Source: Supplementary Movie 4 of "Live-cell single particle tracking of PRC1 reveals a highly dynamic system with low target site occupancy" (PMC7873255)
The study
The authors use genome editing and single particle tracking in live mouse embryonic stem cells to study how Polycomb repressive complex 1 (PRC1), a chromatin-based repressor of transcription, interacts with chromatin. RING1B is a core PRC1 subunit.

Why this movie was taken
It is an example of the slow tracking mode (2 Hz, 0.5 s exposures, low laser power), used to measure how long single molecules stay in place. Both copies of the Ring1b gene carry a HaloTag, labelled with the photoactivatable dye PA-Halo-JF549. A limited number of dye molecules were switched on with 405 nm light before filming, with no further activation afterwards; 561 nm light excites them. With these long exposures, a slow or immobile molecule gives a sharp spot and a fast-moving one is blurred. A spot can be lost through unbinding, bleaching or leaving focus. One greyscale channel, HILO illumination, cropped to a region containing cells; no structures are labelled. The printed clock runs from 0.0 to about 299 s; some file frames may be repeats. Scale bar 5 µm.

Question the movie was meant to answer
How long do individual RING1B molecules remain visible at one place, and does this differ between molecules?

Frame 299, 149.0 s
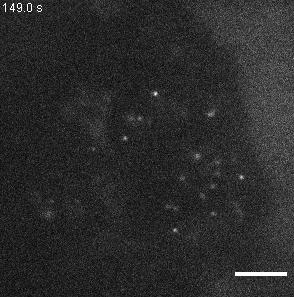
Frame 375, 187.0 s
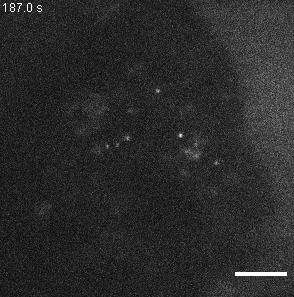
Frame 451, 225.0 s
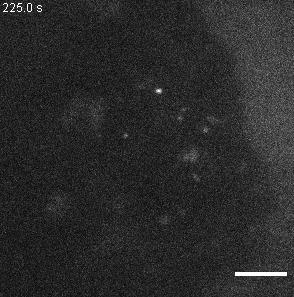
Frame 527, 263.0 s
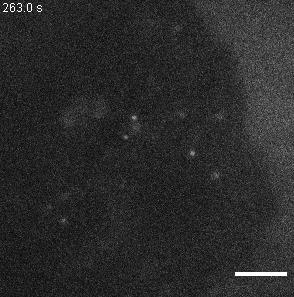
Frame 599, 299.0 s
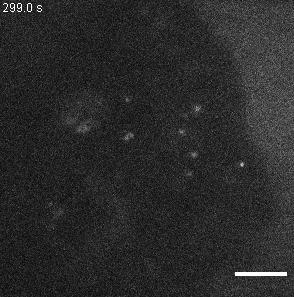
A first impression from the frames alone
Two separate long RING1B holds use nearly the same central place, about 40 s apart. Seen: the central molecule held for about 58 s is lost at 223.5 s. A new molecule is captured at 265.0 s and stays to the end. By eye on the contact sheets the two holds are only about 0.3-0.4 um apart, while the inner reference molecule shifts by under about 0.2 um over the same period. The notes treated these as unrelated captures. Inference: a chromatin region with lasting affinity, perhaps a Polycomb-rich domain, may capture successive molecules for long stays, so hold length might partly belong to the site and not only to the molecule. Chance, or one dye going dark and returning, could also explain it.

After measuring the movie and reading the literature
Two nearby long RING1B stays, possibly by chance
In one movie, one pair of long-held Polycomb protein spots settled about a quarter to half a micrometre apart, 41.5 seconds apart in time; a single such pair is not clearly more than chance gives, so it does not show that the place itself makes stays longer.

Four tests this claim needs cannot be run on the supplied files: a Polycomb-domain marker, a nuclear mask, the dye's dark time in fixed cells, and a slow H2B control. So the cause is untested.

What is seen is one pair of long RING1B stays in one slow movie. The first spot is sharp from 164.5 to 223.0 s and goes out within one frame. Its place stays at background for 41.5 s. A second sharp spot appears at 265.0 s and remains to the end. No frames are identical.

'Nearly the same place' is less secure. Uncorrected, the spots are 0.24-0.30 um apart. Correcting with the reader's inner molecule gives 0.38-0.47 um; correcting with a nearer fuzzy spot gives 0.20-0.28 um. Held spots wander differently, and the inner one, about 5 um away, may be in another nucleus (inference). The first molecule never moved 0.37 um relative to the inner one in 42 s, which argues against a single locus; the fuzzy-spot value does not.

Is the pair unusual? I tracked sharp spots, merged short breaks, required the site to be dark between visits, and compared with holds shifted by 0.8 um. Among 14 holds of 30 s or more this is the only pair within 0.4 um, where chance gives 0.17 (p=0.16). Among 35 holds of 10 s or more there are two, against 0.68 (p=0.12), or against 0.42 within 0.3 um (p=0.06). Among 64 holds of 5 s or more there are three against 2.4. All totals lean above expectation and none is significant. The test recovers only about half of added re-uses, so a modest effect could be missed. Earlier counts without the dark rule were significant, but mostly came from sites that never went dark. Movie 5 shows no significant excess, with weak power.

My reading is chance proximity, about 55%. A shared domain stays possible at about 28%: the paper says Polycomb sites hold PRC1 more stably, and Polycomb bodies recover less in FRAP. Return of one dye, about 12%, is less likely: the second spot is about 28% dimmer and published PA-JF549 dark times are mostly short, under other illumination. I mark the finding 'not real' in the sense that no pattern beyond chance is shown; the two events themselves are real.

The parts of the paper I read, and Fig. 2, do not analyse repeated visits. In peer review the authors describe foci of bound RING1B and say that tracking inside Polycomb bodies was not feasible. Clustering of long-lived Sox2 sites in the same cell type is published. One selected pair adds little to that.

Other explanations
1. One chromatin domain captures successive molecules, perhaps a Polycomb body (about 28%). FOR: 0.20-0.30 um (uncorrected, or corrected by the nearer fuzzy spot) is within what several held spots move in 40 s; the paper states that Polycomb target sites bind PRC1 more stably; FRAP recovers less in Polycomb bodies (Fig. 2i); the re-use totals lean above chance. AGAINST: 0.38-0.47 um after inner correction exceeds any H1-to-inner motion at 42 s, and H1 uncorrected moved only 0.06 um; re-use is not significant; estimated occupancy per site is very low. UNTESTED: no domain marker.
2. The same dye going dark and returning, or the same molecule leaving and rebinding (about 12%). FOR: both holds have one-frame edges and no smear precedes H2 in 529-530. AGAINST: H2 is about 28% dimmer at equal width, though brightness also varies with position; the return excess is at 1-5 s and not significant later. PA-JF549 on bilayers had about half the off-time of PS-CFP2, whose median was 8 frames at 167 Hz with a long tail; the laser conditions differ strongly. UNTESTED: dark time under these conditions.
3. The same spot leaving and re-entering focus (about 3%). AGAINST: loss within one frame while the neighbouring fuzzy spot is unchanged.
4. A second molecule, already bound nearby, switched on by 561 nm light (about 2%). It cannot be separated from chance or rival 1 here.
5. Repeated or identical frames: excluded.

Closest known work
NEAREST OPENED: PMC4381973 (Sox2 in ES cells, 2014). Same: long-lived binding sites gather in places, more so than short-lived ones, and arrivals within clusters were counted over about 20 min. Differs: another protein, thousands of events, 3D, H2B comparison. Left as new here: only that one pair of long RING1B holds was seen close together, which is not a demonstrated effect.
PMC7873255 (source, opened): same movie; more stable binding at Polycomb sites and a reviewer-only map with foci of bound RING1B; no successive holds.
PMC7536177 (opened): PA-JF549 blinking on lipid bilayers; reappearing single dyes mimic clusters. Differs: 2 ms exposures, high power.
PMC5056789 (abstract opening only): Cbx-protein single-molecule tracking and H3K27me3 targeting.
PMC11042322 (abstract opening only): hubs in fly embryos raise local binding frequency.
PMC8967222 (abstract opening only): cohesin loss lowers transcription factor concentration at specific nuclear compartments.

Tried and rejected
NOT RUNNABLE: nuclear mask (no nuclear label; positional jitter was used instead), Polycomb-domain marker, fixed-cell dark time, slow H2B movie.
RAN, AGAINST MY READING, THEN SET ASIDE: (a) pair counts without the dark-site rule: holds of 15 s or longer under 0.5 um, 5 against 1.1-2.0, p=0.007-0.035; of 5 s or longer under 0.3 um, 11 against 3.2-5.0, p=0.001-0.012; of 10 s or longer under 0.3 um, 4 against 0.9-1.5, p=0.012-0.052. (b) sharp tracks, gap 30-60 s, under 0.3 um: 6 against 1.37, p=0.003; holds of 10 s or longer 2 against 0.20, p=0.018. Listing the pairs showed that in most the site was still lit in between, so one flickering structure counted as two visits; the dark rule left 1 of 7 pairs in that gap class under 0.4 um. A check's null lacked the rule, so a check applied it to both sides.
Jitters of 0.5, 0.8 and 1.5 um gave p=0.08-0.33 for holds of 30 s or longer.
The 67 Hz H2B movie was not usable as a dark-state control: its return excess cannot be told from track breaks in fixed spots, and the laser regime differs. Brightness as a same-dye test is suggestive only. Single-molecule drift correction was rejected because references disagree.

